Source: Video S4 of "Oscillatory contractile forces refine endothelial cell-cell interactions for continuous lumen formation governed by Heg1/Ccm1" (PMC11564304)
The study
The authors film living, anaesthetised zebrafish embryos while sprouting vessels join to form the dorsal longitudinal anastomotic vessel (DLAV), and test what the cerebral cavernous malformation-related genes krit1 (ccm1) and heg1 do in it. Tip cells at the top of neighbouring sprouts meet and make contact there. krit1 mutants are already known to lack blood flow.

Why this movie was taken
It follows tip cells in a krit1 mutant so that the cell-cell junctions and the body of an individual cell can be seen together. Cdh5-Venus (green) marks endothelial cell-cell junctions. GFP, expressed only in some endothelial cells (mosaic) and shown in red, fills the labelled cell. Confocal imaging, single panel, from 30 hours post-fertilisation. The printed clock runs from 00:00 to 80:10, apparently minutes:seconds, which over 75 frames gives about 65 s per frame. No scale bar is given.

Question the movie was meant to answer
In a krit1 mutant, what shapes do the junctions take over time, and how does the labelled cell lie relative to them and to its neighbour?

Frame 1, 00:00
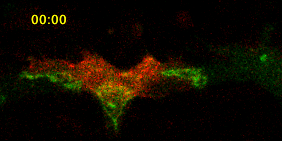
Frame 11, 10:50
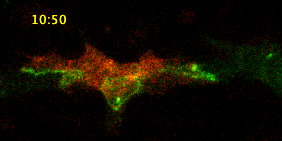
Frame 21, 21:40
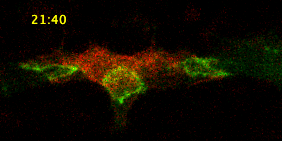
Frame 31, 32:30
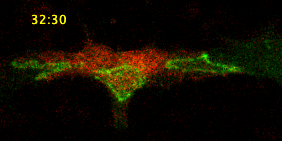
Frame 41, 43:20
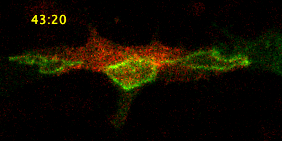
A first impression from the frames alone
The early stalk funnel may be a divided ring that resolves when its apex retreats to a nearly fixed Cdh5 spot. Frames: the Cdh5 bar inside the funnel condenses to a bright spot by about 4 min, then holds almost the same position. The funnel's ventral apex moves dorsally until it reaches the spot at about 13-17 min and largely stops there. The spot then forms the lower corner of the new ring, so the small ventral compartment is eliminated. Inference: the bar was a septum or anchor that became the new rim. If so, this mutant cell resolves one subdivided junction within about 17 min, while the figure-eight on the opposite arm lasts over 30 min. That would make krit1 loss contact-dependent, not a general inability to resolve subdivided junctions.

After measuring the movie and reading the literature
Junction tail shrinks back to a bright spot
In one krit1-mutant zebrafish vessel contact (1 of 1 in this movie), the pointed tail of a cell-to-cell junction ring shrinks back over about 15 minutes to a small bright cluster of adhesion protein that barely moves, but no dividing wall could be seen in the flattened images, so it does not show that the mutant untangled a subdivided junction.

The decisive test, an orthogonal view of frames 1-20, cannot be run: only a projection exists. Everything below concerns one stalk contact in one krit1 mutant.

When neighbouring sprouts join in the zebrafish back, each tip cell keeps a ring-shaped junction with the stalk cell below. Here that ring begins as a funnel pointing down the stalk, with a short bright VE-cadherin bar inside. The first reader saw the point climb to the bar and proposed that the bar was a partition, so the mutant had resolved a divided junction.

The motion is real. The apex climbs 21 pixels in 17 frames while the spot shifts 5, about what the embryo drifts. The gap closes from 19 to about 4 pixels, nearly all by apex movement.

The partition reading is not supported. The bar covers about a third of the funnel's width, and the signal falls to about background on both sides. The right-hand gap is faint in frames 1 and 4, so a dim bridge is not excluded. A divided stalk ring in wild-type Video S10 looks different, with two loops joined at a pinch, a comparison made by eye. Nor does the spot become a lasting rim: it is the corner for about nine frames and is gone by frame 23, while the apex stays put.

The simplest account is a single contact shrinking from its lower end, meeting and absorbing a left-over adhesion cluster. The cause is untested. The labelled cell's lower edge lies within two pixels of the apex in 12 of 18 frames and well above it in six, and red is often raised at the green spot, suggesting bleed-through. An anchor at the spot remains possible: the spot brightens as the apex arrives.

The combined event appears in 0 of 4 other time-lapse movies. Parts recur singly: an internal bar in a heg1 ring, a spot and loop collapse in a wild-type contact, and a ventral strand taken in by a growing krit1 ring, not clearly a retreat.

Fig 3F shows this movie but annotates the left figure-eight. The paper reports wild-type loop retraction, and many krit1 contacts becoming circular. The nearest earlier paper describes junction detachment and incompletely cleared junction protein after ccm1 loss. What is left as new is one apex halting near one spot.

A contact never shown to be divided cannot demonstrate contact-dependent untangling, and no genotype counts of stalk contacts were available to test it.

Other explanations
1. Divided ring resolved, bar as septum becoming rim (first reader): about 10%. For: apex stops near the spot; spot is briefly the corner. Against: bar spans about a third of the funnel, with gaps at both ends from f1, though the right-hand gap is weak in f1 and f4. A divided ring in WT S10 shows two loops joined at a pinch; that comparison is by eye, the same profile was not run on it. The decisive orthogonal view cannot be made.

2. Spot as a local anchor or stop, without being a septum: about 18%. For: near-zero drift-corrected motion, integrated signal rising to f18. Against: two merging dots also raise the signal, and the spot is gone by f23 while the apex stays at about the same level to f30.

3. Spot at another depth (vesicle or opposite face), the meeting being projection overlap: about 10%. For: it turns freely; no z-data. Against: merging with the apex dot and rim, then dispersal there.

Drift, focus or splicing as the cause of the relative motion: not supported, since spot and apex share each frame and no jump was found.

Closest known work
Nearest: PMC8380458 (Lee 2021; opened, passages). ccm1 and heg1 morphants show junction detachment, with junction protein not fully cleared from apical compartments; rasip1 mutants show release of the lower junction end and ectopic VE-cadherin inside rings. Same: both parts, after ccm1 loss. Left as new: only the detail that a retreating tip-stalk apex halts near a fixed internal spot, n = 1.

PMC11564304 (source; opened): WT loop retraction resolves 7 of 9 twisted rings; krit1 contorted junctions persist. Same: a ventral junction end shortens. Differs: krit1, and no second loop shown here.

PMC11550478 (Yin 2024; opened, passages): a few Cdh5 particles inside WT apical compartments; photoconverted internal clusters can move to the boundary. Differs: here the rim mostly comes to the cluster.

PMC6119192 (junction-based lamellipodia) and PMC12848307 (CCM1-anchored actin bundles): search abstracts only, not opened.

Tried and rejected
Drift as the reason the spot looks fixed: rejected; drift is 4-7 px, spot 5 px raw, apex 21 px raw. Bar as septum: no visible bridge, with a weak right-hand gap in f1 and f4 and no matched profile on a known divided ring. Spot as lasting rim corner: only about f14-22. Red foot as driver: 12 of 18 frames match within 2 px, 6 do not, and bleed-through is likely; kept as untested. After f21 the red fit often jumps to the stalk end. WT S10 spot tracking left its window after about f20 and the heg1 tracker hopped to other sites after about f50, so persistence there is by eye. Duration of the opposite-arm figure-eight was not measured. Orthogonal views for f1-20 do not exist; Video S5 is one reconstruction of a ring resembling the late stage.

